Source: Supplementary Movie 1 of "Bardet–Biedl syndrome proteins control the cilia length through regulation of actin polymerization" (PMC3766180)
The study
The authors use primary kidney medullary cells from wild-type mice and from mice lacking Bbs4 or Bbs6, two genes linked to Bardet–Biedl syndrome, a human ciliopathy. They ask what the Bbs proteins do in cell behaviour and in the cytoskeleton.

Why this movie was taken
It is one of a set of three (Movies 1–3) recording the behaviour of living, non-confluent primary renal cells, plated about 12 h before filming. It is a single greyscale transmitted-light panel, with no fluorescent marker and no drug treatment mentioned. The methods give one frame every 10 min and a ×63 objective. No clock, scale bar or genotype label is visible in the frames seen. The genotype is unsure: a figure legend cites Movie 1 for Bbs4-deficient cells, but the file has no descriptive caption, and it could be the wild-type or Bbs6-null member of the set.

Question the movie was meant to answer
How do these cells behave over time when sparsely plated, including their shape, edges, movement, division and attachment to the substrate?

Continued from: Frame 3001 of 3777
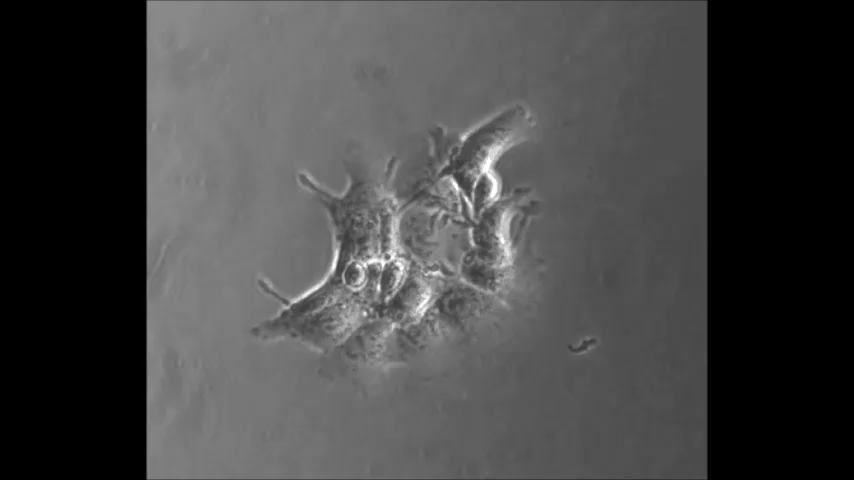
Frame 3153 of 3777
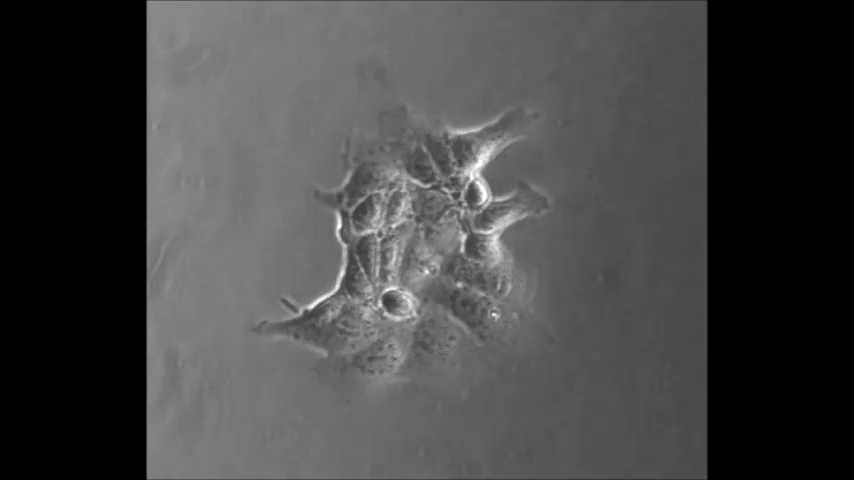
The island relaxes across the top and closes its ring again, while tension remains along the left flank. The upper cells push a thin, faint lamella outward, and the irregular bridge is gradually taken into broader, granular cells with fine radiating borders. The left and right groups are therefore joined by more than a strand, although a smooth, very thin patch remains between them.

On the left, the compact bodies first stretched into narrow, parallel cells as the transverse border above them moved outward, and the upper cells then shortened into two ovals. Cells are probably exchanging length across a shared junction. The outer arc steepened into a straight, bright edge as its upper spikes shortened.

A flat central cell came and went, and a dark body at its lower end thickened late into a bright-rimmed oval. Pre-mitotic rounding is possible, but no cleavage is visible, and compression or loosening would look similar. The right-hand cell extended a blunt, fan-tipped arm outward, and the lens-shaped cell beside it rounded up but stayed wedged in place.

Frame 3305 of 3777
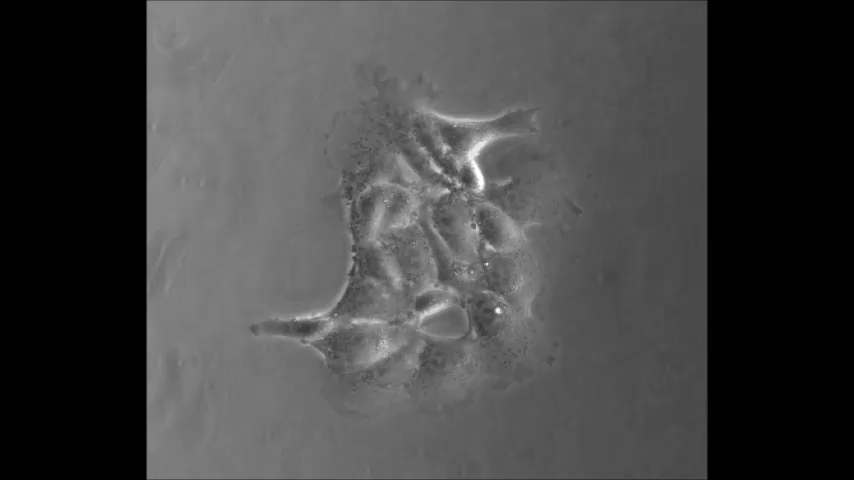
The island relaxes into a flatter, nearly continuous sheet, with adhesion and lamellar spreading now outweighing contraction except at the upper-right and left-corner anchors. The narrow left-flank cells broaden, and flat cells with faint nuclei gradually occupy the thin central patch, so the ring is filled by spread cytoplasm. A slight focus change early on softens borders, but the later widening is real.

The outer left arc loses its bright, steep rim as its side spike fades, so cable tension there has probably dropped. The right-hand arm spreads into a thin, ragged lamella; the domed cell at its base rounds briefly, then flattens. The upper-right crescent stays taut, and the lens-shaped cell is drawn along its curved edge.

The lower bright oval cell stayed rounded for most of the interval, then flattened into a wedge without visible cleavage, which weakens my pre-mitotic reading. A smooth, rimmed oval opened beside it late, probably a gap left as the cell shifted, though a vacuole or very thin lamella is possible.

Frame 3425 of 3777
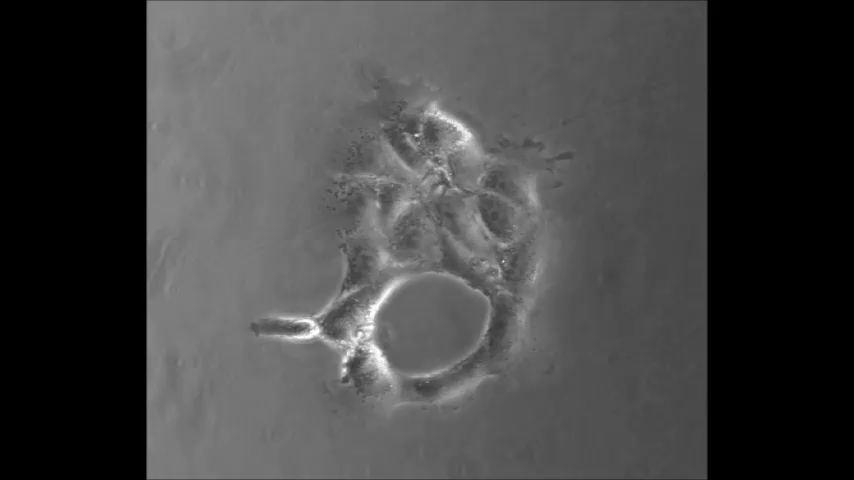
The island tears open rather than sealing. The small oval gap widens steadily into a large, round hole, its area about doubling in the last 20 min of the interval; its border is shared by several cells and its interior matches the bare substrate, so the vacuole and thin-lamella readings in my last note now look unlikely. Lower cells lose their broad outer lamella and stretch into a narrow, curved band, yet the ring stays joined. Contracting neighbours probably pull the rim outward faster than lamellae or a purse-string could close it; the smooth, round margin fits distributed tension.

The wedge-shaped cell merges into that rim. The left rim thickens, then draws into two domed bodies meeting at a granular, bright node. This could be neighbours retracting around a shared junction; division is not established. The corner process becomes a rod sharply constricted from the island.

At the upper right, the taut arm finally loses its hold: it persists at first, then retracts into a bright-rimmed oval cell, which later broadens. Only faint spots mark where the arm had lain. The darker patches farther out were there before it let go, so they are probably the ruffled edge of the right-hand cell's lamella or drifting debris, not retraction remnants.

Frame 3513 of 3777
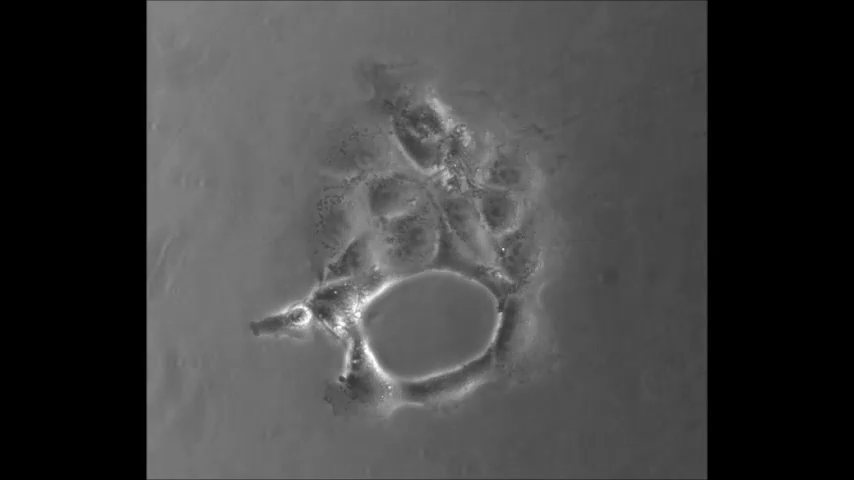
The hole keeps growing but slows sharply: it stretches from a circle into a wide oval, gaining roughly a third in area, most of it early, and its ring of cells stays joined. No lamella crosses the bare substrate, so rim tension and outward pull are probably coming close to balance. The two left domes first merge into one smooth, taut rim, and that rim later draws to a granular corner. This fits neighbours remodelling a shared junction and gives no support for division. A small notch on the right rim probably marks another cell–cell contact under load.

Away from the hole, the upper cells relax into flatter, cobblestone-like cells with clearer nuclei, and the lower-right and lower-left cells spread faint lamellae outward. The upper-right cell's bright edge holds at first, then two thick lobes flank a cleft before flattening around a granular junction; division is possible, but squeezed neighbours fit equally well.

The corner rod loses its rim and thins, leaving a small ring-like body at its base, perhaps a bleb or vacuole.

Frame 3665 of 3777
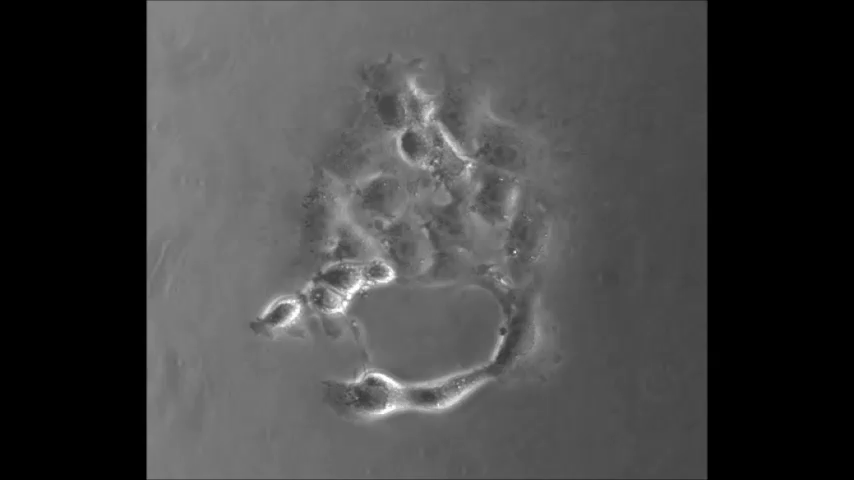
The ring around the hole is close to failing at its left side, so the balance I described was only temporary. The left wall first splits into parallel strands, then thins to a fine, beaded thread that still spans the gap. Cells at both ends contract as it thins: the lower-left cell draws up into a bright-rimmed dome, and the left-corner cells compact into several thick bodies. Actomyosin pull has probably drained cytoplasm from the bridge, leaving a tether of membrane or junction; the beading fits a thin, tensed tube. The hole itself enlarges only slightly.

The upper rim, by contrast, loses its bright, steep edge, flattens and edges slightly into the hole, as expected if tension fell and a lamella could advance. The lower band narrows but stays joined on the right.

The corner rod thickens into a bright-rimmed oval, absorbing the ring-like body; it is probably a small cell or a displaced cell body, so bleb or vacuole now seems less likely. The uppermost cells also tighten, without a visible cleavage.

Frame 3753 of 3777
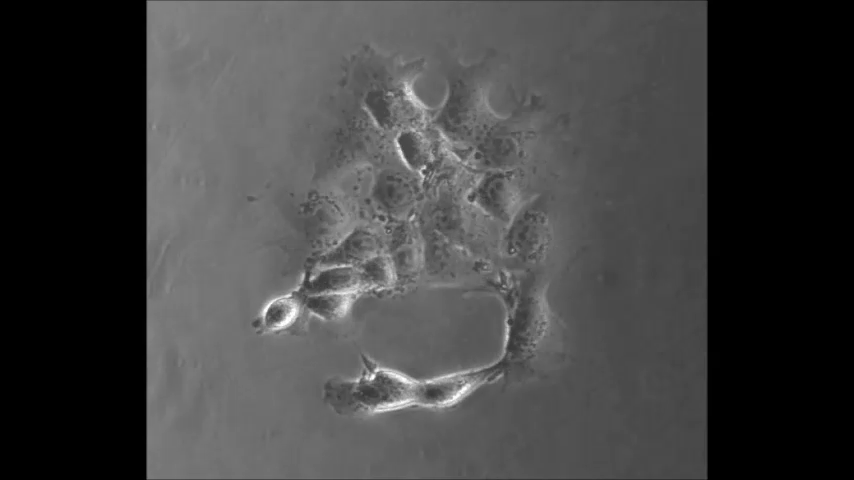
The left wall of the ring gives way at last, turning the enclosed hole into an open bay. The thread first persists, then its material gathers toward the lower end into a thick, short process with only a faint strand above; by the end the strand is gone and a tapered stump is left on the lower-left cell. The rupture therefore comes in the last 10–20 min of the interval. The bay shows no immediate recoil, so the thread may have carried little load by then, with substrate adhesions holding the surrounding cells, but there is too little time after the break to say whether it will widen.

The left-corner cells lose their steep rims and stretch into parallel wedges converging on a dark node, a change already under way before the thread broke. The small cell beyond it rounds up but stays tethered; no division is visible. The lower band draws into two spindle-shaped cells with a narrow waist, and its right-hand connection thins to fine strands, making that contact the next likely weak point.

The upper cells flatten outward, while two concave, smooth notches deepen between anchored edges. A focus shift sharpens granules and nuclei, so the added granularity need not mean stress.

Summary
These kidney epithelial cells behave as a mechanically coupled island: actin-driven lamellae and substrate adhesion spread it, while actomyosin tension, carried across cell–cell contacts, pulls it in. These molecular roles are known from other epithelia and inferred here. The file repeats each image about 30 times: it holds 126 different images, so at 10 min per image it covers about 21 h, and 3 file frames equal about 1 min.

About six domed cells form a compact island at frame 1. They rearrange internally, then spread into a flatter sheet of about a dozen cells by 1441 (8 h). Probable divisions occur at about 288–407, 799–855, 1968–2024, 2178–2241 and 2325–2388. Until about 1900 the island spreads to roughly 2.6 times its first area; its footprint then stays nearly level until about 3000 while its shape changes faster. Contraction dominates at 2433–2761, leaving cells joined by thin bridges. Lamellae then close most gaps by 2913, and after renewed tightening at 3001 the island becomes a nearly continuous sheet by 3305. A hole opens by 3425, slows its growth by 3513, and loses its left wall just before the end. The island ends about 3.5–4 times larger, with perhaps 20 cell-like bodies, its centre having moved less than about one cell diameter.

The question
The movie answers this partly. Shape and edges are clear: cells alternate between domed and flat, and edges between lamellae and taut arcs with retraction fibres (frames 1, 2105, 2673, 3153). Cells exchange neighbours and the island remodels in place, with no sustained migration. Attachment is dynamic: anchors slip and reform locally, but no cell is clearly lost. Cohesion is strong but fallible (bridge at 2673, broken ring at the end). Division is probable, and the rise in cell number supports it; 2325–2388 is clearest, because a rounded cell becomes two lobes sharing a narrow waist, but chromosomes are unresolved. Some dark rods and ridges on the right-hand cells are fragments that drifted in and stuck, not protrusions. With uncertain genotype and no labelled control, the movie cannot show what Bbs proteins do. Other work links Bbs6 loss to more stress fibres and focal adhesions in kidney medullary cells (reported in PMC10485897), which transmitted light cannot test.

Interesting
1. A hole opened and grew (3305–3513), slowed, and broke open at the very end, although earlier gaps closed (1823–1940, 2313–2433). Gap fate may depend on local tension versus lamellar advance. The sequence is clear, the cause uncertain. Traction-force imaging, laser cuts of the rim and mild myosin inhibition with blebbistatin would test it.

2. Neighbouring regions contract and relax out of step (2585–2849). Tension may be set cell by cell, perhaps through local RhoA activity or adhesion turnover. I am fairly sure of the asynchrony, but not of any regular rhythm. A RhoA biosensor with paxillin and myosin markers, compared across known genotypes, would test this.

3. Some rounded cells stay wedged between neighbours and later flatten without visible cleavage (the lower oval cell, rounded for about 50 min around 3137–3284). Compression, temporary adhesion loss or aborted mitosis could explain this. I am confident of the rounding, less so of the cell's identity throughout. A histone–membrane reporter with 3D imaging would separate these, and a caspase reporter would check for early death.

